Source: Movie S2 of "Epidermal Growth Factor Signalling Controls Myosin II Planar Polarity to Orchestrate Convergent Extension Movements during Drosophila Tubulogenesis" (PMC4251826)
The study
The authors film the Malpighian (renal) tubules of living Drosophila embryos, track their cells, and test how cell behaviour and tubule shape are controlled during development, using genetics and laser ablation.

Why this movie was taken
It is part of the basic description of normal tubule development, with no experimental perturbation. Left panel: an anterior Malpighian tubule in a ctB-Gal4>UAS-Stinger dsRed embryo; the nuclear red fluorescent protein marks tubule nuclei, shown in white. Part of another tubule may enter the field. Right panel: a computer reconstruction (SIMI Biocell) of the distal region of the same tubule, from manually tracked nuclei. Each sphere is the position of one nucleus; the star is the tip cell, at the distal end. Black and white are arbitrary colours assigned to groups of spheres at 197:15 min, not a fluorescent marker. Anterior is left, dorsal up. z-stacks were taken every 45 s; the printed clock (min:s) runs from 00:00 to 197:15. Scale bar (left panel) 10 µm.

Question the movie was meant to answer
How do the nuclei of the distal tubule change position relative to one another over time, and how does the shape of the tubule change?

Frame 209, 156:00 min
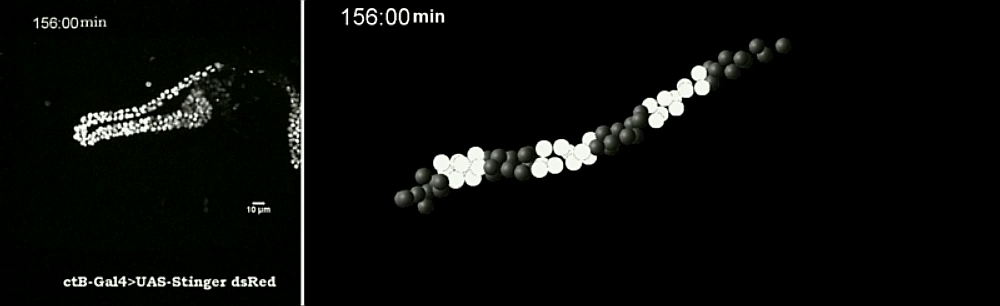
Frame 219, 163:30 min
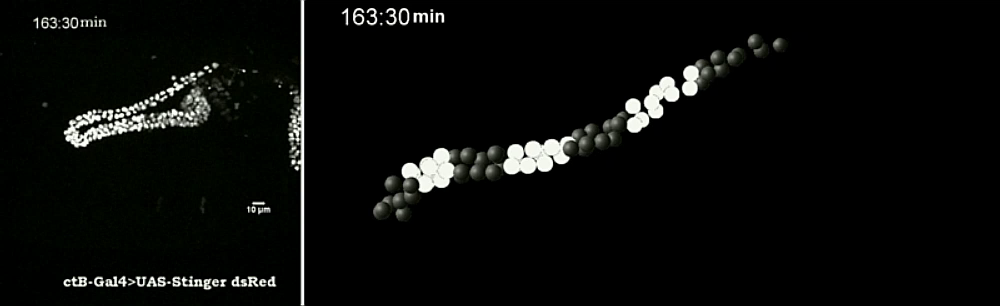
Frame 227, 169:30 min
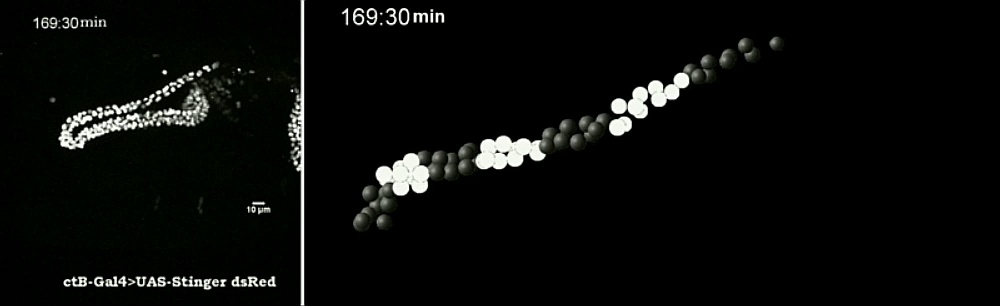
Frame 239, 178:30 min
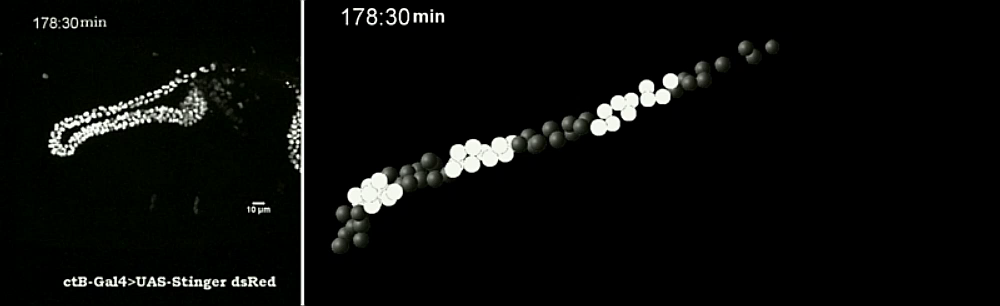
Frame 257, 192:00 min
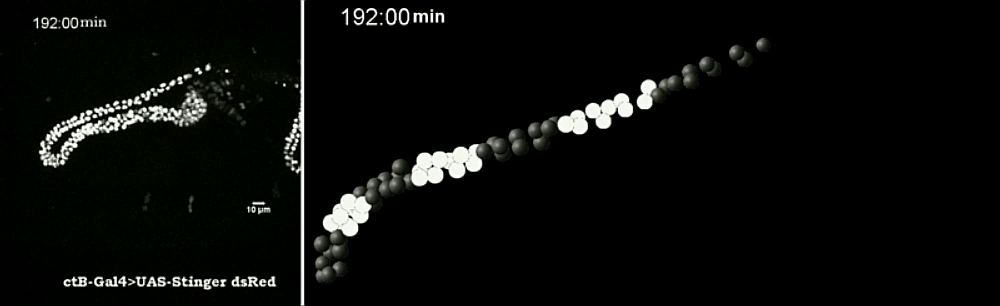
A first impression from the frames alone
Near-tip nuclei settle into lasting doublets that then spread apart, so late lengthening here may not come from neighbour exchange. Seen: by about 156–163 min the last nuclei form one single nucleus followed by overlapping pairs at nearly the same axial level. The two pairs nearest the tip keep what looks like the same membership to 197:15. From 163:30 to 197:15 the spacing between these two pairs rises by roughly a third to 40% in the close-ups, with no nucleus entering the gap. Inference: the wall may have reached a two-cell circumference here, with nuclei opposite each other, and then switched from intercalation to cell elongation. The earlier notes credit such spreading mainly to local slippage. A tip-to-bend maturation front would also explain why the bend group stays broad.

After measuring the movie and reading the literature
Paired nuclei near kidney-tube tip spread apart
In one growing fly kidney tubule, two pairs of nuclei near the tip moved about 40% further apart with no other nucleus coming between them, but without cell outlines we cannot tell whether the cells grew longer or were still sliding past each other.

What cannot be tested comes first. No movie here shows cell outlines, or the number of cells round the lumen, for this part of the tubule at this age. So whether cells elongate is open.

What is seen is firm but small: two of two pairs of nuclei nearest the tip, in one normal embryo. The pairs are themselves a product of cell exchange, since one nucleus of the first pair lay level with the second pair before joining its partner. From about 154 min the pairs keep their members. Between about 163 and 197 min the distance between them rises 39% in the reconstruction and 37% in raw nuclei from Movie S1, apparently the same embryo. The two measures agree (r = 0.98, 16 frames), which matters because tracked positions were saved only every 9 min. The space between the pairs stays dark in every 10-frame bin from about 160 to 235 min, while the same track was bright before they parted. A bright nucleus entering is excluded.

Several measurements limit the claim. The rise is a burst at 172-185 min, partly because the first pair shifts towards the end nucleus. The interval from end nucleus to first pair gains only 8%. After about 197 min the empty gap narrows again, and further growth is widening within the pairs, by axial separation of their members or larger nuclear images. That weakens the idea of fixed doublets at later times.

The interpretation is therefore partly supported: spreading without nuclear exchange is shown, cell elongation is not. The paper's sections show three cells round the lumen at stage 15 and two at stage 16. Sliding from three to two at constant cell length would raise length per nucleus 1.5-fold, close to the 1.37-1.46 measured. I rate this hidden sliding equal to cell lengthening, at 40% each. Stretch between anchored tip and moving bend could drive lengthening; in one EGFR-DN tubule a near-tip gap opened and closed again with group order kept, so gaps are not special to normal tubules.

The paper shows the two-cell end state and this frame in Fig 1 and credits intercalation; it does not describe this spreading in the parts read. Rearrangement followed by shape change is already stated for these tubules (PMC2941037). Gaps appear in order from tip to bend, four of four, in one embryo: a lead only. Membrane-labelled tubules, scoring axial cell length and cells round the lumen near the tip from stage 15 to 16, would decide: lengthening predicts longer cells in a wall already two cells round; sliding predicts constant length as three become two.

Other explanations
(a) Hidden end of intercalation, about 40%, equal to the favoured view. Cell bodies still overlap round the lumen and slide from three to two cells while no nucleus passes another. For: Fig 1D shows three cells at stage 15 and two at stage 16; the predicted 1.5-fold spacing rise fits; members of pairs part axially after about 197 min. Against: nothing direct.
(b) Passive stretch between anchored tip and advancing bend: a cause of cell lengthening, counted in the 40% above. For: tip cells bind muscle and oppose forward extension; the source paper says tethering will produce force, though it applies this to intercalation in the proximal half; the EGFR-DN gap opens and closes. Against: no tension measured; mutant n = 1.
(c) Nuclei shifting inside cells, tube tilt or roll, or nuclear enlargement, about 15%. For: A rolls; T-A rises then falls; pair extents grow. Against: centres of A and B part, with a clear gap.
(d) Untracked nuclei filling the gap, or a tracking or interpolation artefact, under 5% together. Bright nuclei are excluded by the projection; a nucleus lacking the marker is not.

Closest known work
Nearest: PMC2941037 (opened, passages). It states that these tubules change by cell rearrangement and finally by cell shape as cells become squamous, citing earlier work; also that cells enlarge. Same general order; not followed by nucleus or position in the passages read.
PMC4251826 (source, opened): same tubule, two-cell end state; no separate spreading phase.
PMC3898071 (opened, passages): tip anchorage opposes forward extension; two cells round the lumen by stage 16; no nuclear spacing seen.
PMC7729023 (opened, passages): tracheal branches, where cell elongation and intercalation are separable and elongation alone can give full length; other organ, simultaneous there.
Left as new: the measured spreading of two near-tip pairs without nuclear exchange, in one embryo.

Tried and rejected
My first summary, that length occupied by A+B rises 47%, was too generous: it mixes separation between pairs with widening within pairs, so centre spacing replaces it. Automated sphere fitting lost the rear B nucleus after about frame 241. The 9-min key frames could not be recovered from motion of T because of pixel stepping. Colour centroids in S6 and S8 were unreliable because of folding and hiding. Kymograph tracking of B-C and C-D was stopped at frame 299. Test for a split inside each pair was ambiguous (dip ratio about 0.8 falling to 0.5).

